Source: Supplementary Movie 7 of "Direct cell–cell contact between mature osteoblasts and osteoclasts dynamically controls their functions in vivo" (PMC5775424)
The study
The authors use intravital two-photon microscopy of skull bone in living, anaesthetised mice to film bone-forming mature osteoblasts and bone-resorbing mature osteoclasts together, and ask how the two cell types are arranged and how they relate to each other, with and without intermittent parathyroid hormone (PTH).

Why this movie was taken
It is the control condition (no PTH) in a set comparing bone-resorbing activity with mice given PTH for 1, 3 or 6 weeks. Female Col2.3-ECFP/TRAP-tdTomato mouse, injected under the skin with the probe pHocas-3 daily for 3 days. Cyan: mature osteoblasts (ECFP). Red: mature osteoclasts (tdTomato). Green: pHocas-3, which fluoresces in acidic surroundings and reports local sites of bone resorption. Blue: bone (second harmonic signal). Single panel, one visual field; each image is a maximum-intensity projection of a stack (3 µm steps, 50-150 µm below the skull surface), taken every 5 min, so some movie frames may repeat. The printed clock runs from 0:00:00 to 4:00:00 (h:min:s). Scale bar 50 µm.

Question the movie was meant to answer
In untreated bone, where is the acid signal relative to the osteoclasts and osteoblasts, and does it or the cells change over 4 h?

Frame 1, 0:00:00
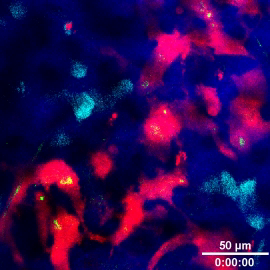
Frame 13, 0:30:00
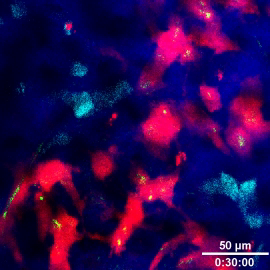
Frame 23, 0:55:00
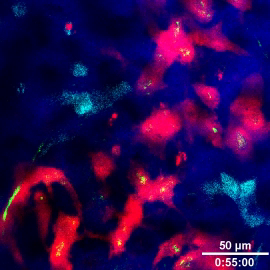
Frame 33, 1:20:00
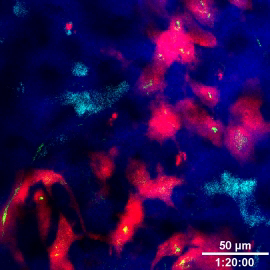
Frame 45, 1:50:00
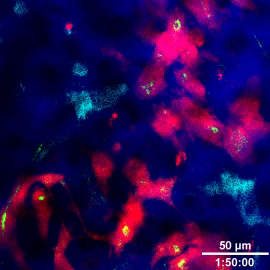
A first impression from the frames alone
An osteoblast draws back from an osteoclast lobe as that lobe builds a long-lasting acid site. Seen: at 0:00 the dim arm of this osteoblast reaches almost to the large osteoclast's lower lobe, which has only weak acid specks. From about 1:30 to 3:20 the arm shortens by roughly 10 µm by eye into a dumbbell shape. A clear gap opens, and over the same period pHocas-3 in the facing lobe grows from specks into a mottled patch that lasts to 4:00. Inference: losing close contact may release resorption locally, or active resorption may drive the osteoblast arm away. The notes' 'reshape in place' hides this paired change. It is one pair, the two events overlap in time, and dimming of a thin arm could mimic retraction.

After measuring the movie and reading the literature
Osteoblast arm shortens beside an acidifying osteoclast lobe
In one cell pair in untreated mouse skull bone, a bone-forming cell's arm shortened by about 12 µm while the neighbouring bone-resorbing cell turned acidic, but the acid did not clearly follow the withdrawal and no link between widening gaps and acid was found in the three movies where it could be tested.

What cannot be tested comes first: the file holds projections of one pair with no perturbation, so three-dimensional contact and cause are untested. The tests that could be run do not support the proposed link.

The two events are real in this pair (1 of 1). The arm of an osteoblast in the upper left points at the lower lobe of a large osteoclast, about 2-6 µm away in projection. The tip withdraws 12 µm over four hours, in a small early step and a longer later phase, and the gap reaches about 8-13 µm. The arm brightens as it shortens, so the late withdrawal is not fading. The osteoclast edge advances slightly, so the osteoblast withdraws. Acid signal in the lobe rises several-fold on a non-linear display scale.

If lost contact released resorption, acid should follow withdrawal. The facing acid site begins at about 78 min, while the arm is nearly still; fast withdrawal begins at about 108 min, with overlapping intervals. Acid leading or simultaneous fits best. The facing site then loses about 70% of its signal while the gap is widest. The acid that lasts is a second site in a new bridge to a lower osteoclast, about 20 µm from the osteoblast. The early arm step before the acid is the best remaining evidence for release.

The pairing is not specific. Acid also rose in 4 of 12 other osteoclast regions, 3 of them more than 40 µm from an osteoblast; it fell in 5. All 3 osteoblasts measured lost projected area, 2 without a new acid lobe seen facing them. In three PTH movies acid rose in 2 of 14 tiles that osteoblasts receded from and 15 of 62 others; this does not test untreated bone. Against coincidence, this movie has less acid near osteoblasts, as the paper's contact effect predicts. A depth change also remains possible, because only XY drift was corrected.

The source paper holds the main idea: Fig. 2g shows a pair separating as its resorption index rises, with population support in Fig. 2h, and Fig. 6e plots the rise for this field. In my measurement of the Fig. 2g pair the osteoclast withdraws. Repulsion of osteoblasts by osteoclasts is known in culture. What is left as new is one osteoblast arm withdrawing near a lobe that turns acidic. A useful test is three-dimensional distance and acid traces over many pairs in untreated bone.

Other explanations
1. Loss of close contact releases resorption (about 12%). For: the paper's population result (34 against 67 cells) and Fig. 2g; the early -3.8 µm step precedes the acid. Against: no contact shown; acid begins no later than the fast withdrawal; facing acid falls while the gap widens; 2 of 14 receding tiles gain acid. The tiles are in PTH-treated bone and not independent, so this weighs lightly.
2. Active osteoclast drives the arm away (about 8%). For: acid leads or coincides; Semaphorin 4D-Plexin-B1 retraction is known in culture. Against: 1 pair; culture retraction begins about 2.5 min after receptor activation; 2 of 2 other osteoblasts also shrink without a new acid lobe seen facing them.
3. Slow depth change or tilt of cells in z (about 20%). For: 3 of 3 osteoblasts shrink in projection, a dim one fades 1402 → 10, bone-signal correlation to the first frame falls to 0.95. Drift correction was XY only. Against: bone sharpness constant (3.15 → 3.08), the arm brightens while shortening, and osteoclast regions change in opposite directions.
4. XY drift, duplicate frames, simple dimming: not the main cause.

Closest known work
Nearest: PMC5775424 (source; opened). Same reporters and probe; Fig. 2g shows separation with rising acid. In my Movie 2 measurement gap and acid half-rises are 215 and 220 min, and the osteoclast edge withdraws (165 → 149 px). What is left as new: in this 1 pair the osteoblast arm withdraws instead.
PMC5482063 (passages opened): osteoclasts repel osteoblasts through Semaphorin 4D-Plexin-B1 and local activation retracts protrusions; culture, no acid readout.
PMC8035405 (passages opened): SLPI prolongs contact and suppresses osteoclasts; no arm withdrawal tied to acid in the passages read.
PMC6443987 (passages opened): review repeating the contact finding.
PMC5482982 (abstract only): osteoclasts resorb while moving.
PMC12266958 (abstract only): time-lapse co-culture on bone slices.

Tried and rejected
Acid fraction against distance from osteoblasts, five movies: Movie 7 has less acid near osteoblasts (0.25% at 0-4 µm, 2.67% beyond 25 µm), which agrees with the paper's contact effect and goes against a pure coincidence reading; Movies 8 and 2 give the opposite at 0-4 µm, perhaps because cyan edges leak into the green test, and Movies 9 and 10 are low everywhere, so it was not used.
In the region table some osteoblast distances may be wrong where mixed colours count as cyan, and fixed boxes mix cell movement with signal. The arc osteoclast lost acid (7656 → 115) as its measured osteoblast distance fell 24 → 13 µm, which fits an inhibitory effect, although far from contact.
Debris spots failed as focus markers. Breakpoint intervals overlap, so no firm order is claimed. Positive check: gap and acid measures recover the Fig. 2g pair in Movie 2. My earlier wording, a field-wide acid increase, was too broad: 4 of 12 other regions rose and 5 fell.

